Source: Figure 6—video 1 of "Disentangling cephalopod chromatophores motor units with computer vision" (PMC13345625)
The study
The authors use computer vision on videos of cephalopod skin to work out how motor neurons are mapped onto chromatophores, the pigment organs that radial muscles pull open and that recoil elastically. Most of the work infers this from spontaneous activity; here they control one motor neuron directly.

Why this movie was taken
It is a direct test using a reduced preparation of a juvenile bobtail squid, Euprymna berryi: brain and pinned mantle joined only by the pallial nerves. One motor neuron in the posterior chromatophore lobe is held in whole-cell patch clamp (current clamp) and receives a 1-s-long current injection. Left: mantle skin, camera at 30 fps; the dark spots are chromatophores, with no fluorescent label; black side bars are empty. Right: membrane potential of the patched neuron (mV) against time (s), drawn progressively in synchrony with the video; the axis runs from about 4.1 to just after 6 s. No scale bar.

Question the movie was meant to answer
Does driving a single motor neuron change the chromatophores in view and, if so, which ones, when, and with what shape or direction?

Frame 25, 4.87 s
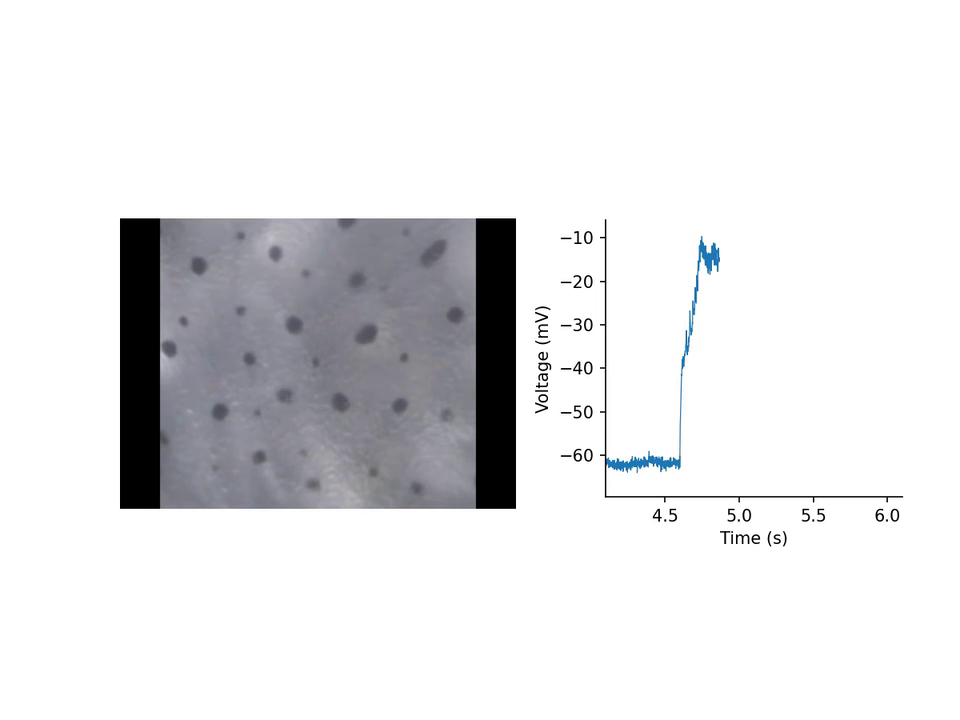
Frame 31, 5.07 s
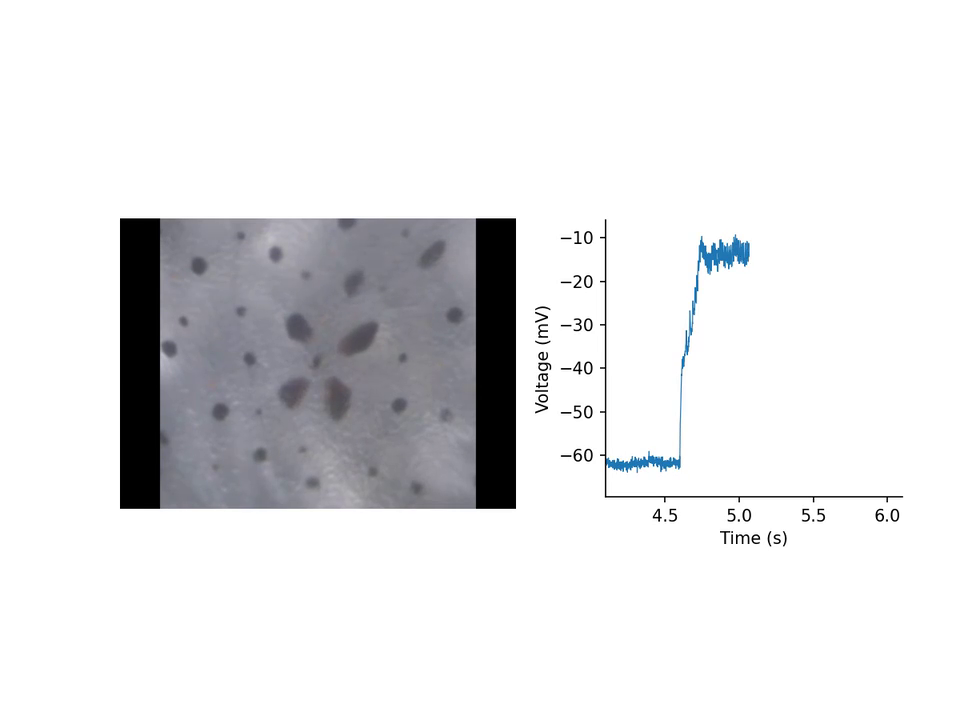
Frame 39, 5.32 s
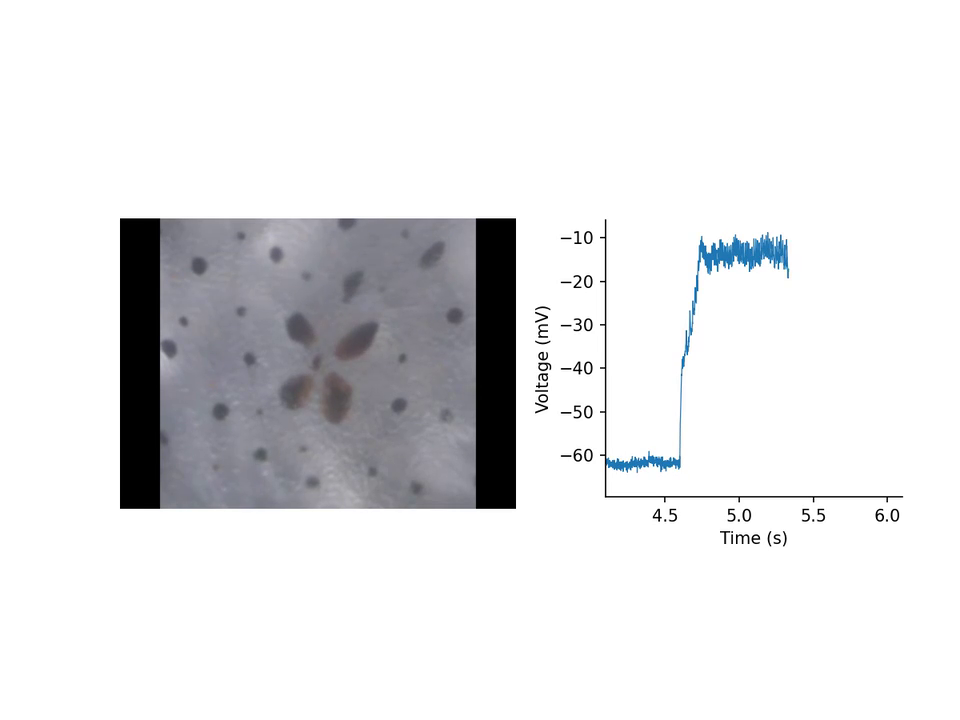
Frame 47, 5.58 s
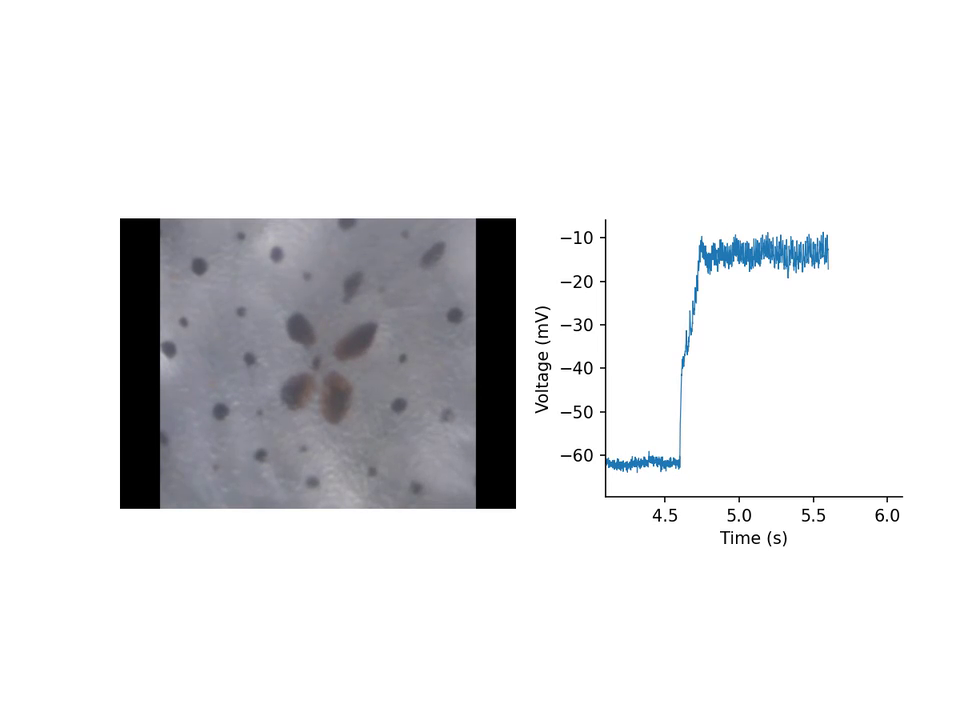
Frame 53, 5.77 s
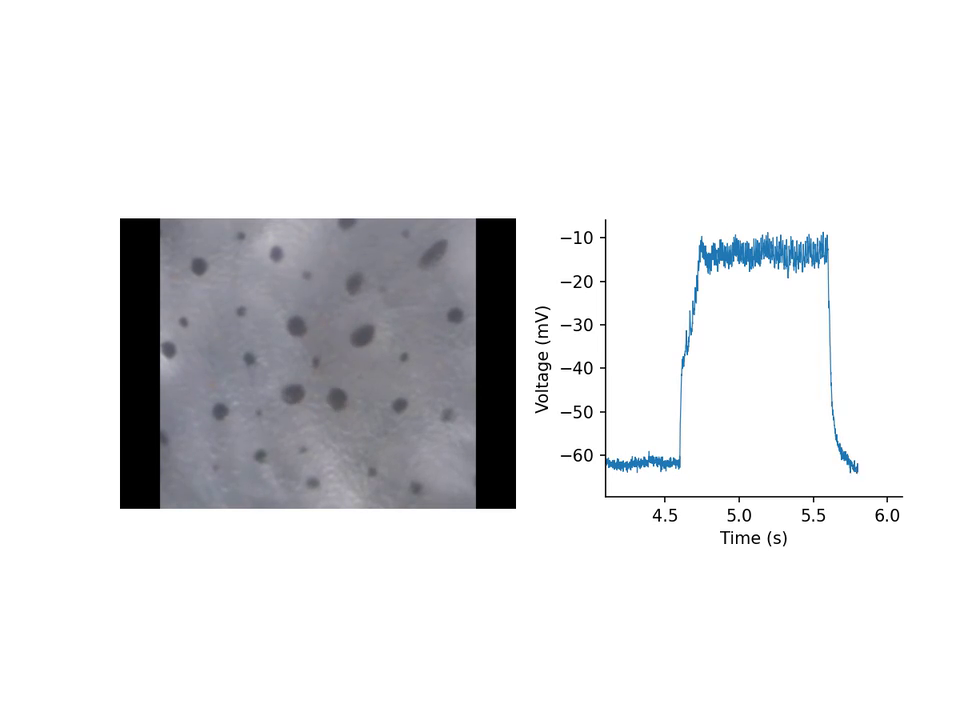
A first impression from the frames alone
One motor neuron pulls four sacs toward one shared skin point, like petals, so the unit looks like a patch of skin and not a set of whole chromatophores. Seen: the four sacs become ovals or wedges pointing inward, pigment thins mostly on the facing sides, and the outer edges move little. On relaxation the sacs withdraw away from the shared skin. Known: sacs are opened by radial muscles, and one sac can be served by several neurons. Inference: the axon arborises at that spot and supplies whichever radial muscles end there, whatever sac they belong to. Muscle-to-muscle contact at a common anchoring point could give the same convergence.

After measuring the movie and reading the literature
One nerve cell pulls neighbouring colour spots together
In one sweep of one squid motor neuron, five of five main responding pigment spots stretched toward the skin between them, which is what the source paper already reports and draws.

Cephalopod chromatophores open when radial muscles pull on a pigment sac. If one neuron supplied whole organs, each sac should open roundly. Here, driving one patched neuron makes neighbouring sacs lengthen toward the skin they surround. That is seen. Why they do so is not tested in this movie, because neither terminals nor active muscles are imaged.

The evidence against a strong reading comes first. Displacement lines miss a common point by 15-17 px, about one resting sac diameter, and that miss alone is not better than chance (p=0.13 for four sacs, 0.06 for five). The lower right sac also spreads outward, two stretch axes differ from the displacement by 36-46 degrees, and thinning on the facing side is missing in the top sac. A shared zone is supported; a point is not.

The narrower claim holds. In this one unit and one sweep, 5 of 5 main responders shift toward the centroid of their resting positions (mean cosine 0.93, p=0.0003). The result survives removing any one sac, three thresholds and a segmentation without hand-drawn boxes. It is already present at frames 26-28, and the same test before stimulation finds nothing. Of 17 other measured spots, none expands. The reader's "four" leaves out the top sac and a tiny central spot.

A set of facing sectors, not whole organs, is the best explanation for this unit. Mechanical spread probably contributes: 14 of 17 non-expanding spots move inward, up to 4.6 px, and three on the left move slightly outward. This is far less than the 17-35 px advance of the sacs' inner edges. An axon arbor centred on the spot remains inference. The pipette held neurobiotin, but I found no filled arbor in the figures opened, and Figure 8's legend says contacts cannot be confirmed.

The source paper already says this. It describes "partial, directed, petal-like expansion of each one towards a virtual common center" and reports 16 neurons from 12 animals. Figure 6b marks the centre, and Figure 6c outlines the petals. Figure 1g plots slice orientations. Its Discussion suggests that axons innervate muscles within restricted skin regions, the reader's own idea, and names mechanical coupling. CHROMAS, the nearest other paper opened, had used anisotropy to infer split innervation.

What remains is a chance-corrected convergence measure and a rough size for the skin drag, from a single unit. The finding is a correct rediscovery of the movie's stated message.

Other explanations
1) Mechanical spread or muscle contact at a shared anchor: about 12% as main cause, likely a contributor. For: 14 of 17 non-expanding spots move inward, up to 4.6 px; the paper names coupling of unknown amplitude. Against: drag is much smaller than the 17-35 px inner-edge advance, and direction is already set at frames 26-28, though 30-fps video cannot exclude fast mechanical transmission.
2) Electrically coupled or co-recruited neurons: about 5%. For: the paper raises coupling for isotropic cases. Against: nothing here tests it.
3) Whole-sac expansion plus skin drag: about 2%. Against: outer edges near-fixed in 4 of 5; elongation in 5 of 5.
4) Drift, splice or segmentation artefact: under 1%. Against: pre-stimulus null and box-free rerun.

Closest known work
PMC13345625 (source, opened): same movie, observation and sector interpretation. Left as new: only a chance-corrected convergence test and the size of bystander drag, for one unit.
PMC12303566 (CHROMAS, opened at passages): nearest other paper; anisotropic expansion used to infer multiple innervation and distributed motor units in the same species; no patched neuron or convergence in the passages read.
PMC3069962 (opened at passages): synchronised chromatophore oscillations in semi-intact squid; whole-organ size, not directed pull.
PMC8250766 (title and opening only): speed, not direction.

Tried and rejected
Exact-point convergence: not beyond chance on miss distance alone. First segmentation merged sacs and included a blank strip; replaced by boxes, then checked box-free. Line profiles caught neighbouring sacs, so edges come from masks. Drift and splice rejected. The tiny spot is excluded from direction tests because it sits at the centre. Faint bystanders are unreliable: j drops out at the highest threshold, and h and i fall to 0.71-0.90.
Corrected from my first draft: "dragged spots keep their size" was too strong (h and i read 0.75-0.78); I had not noted that the pipette held neurobiotin.

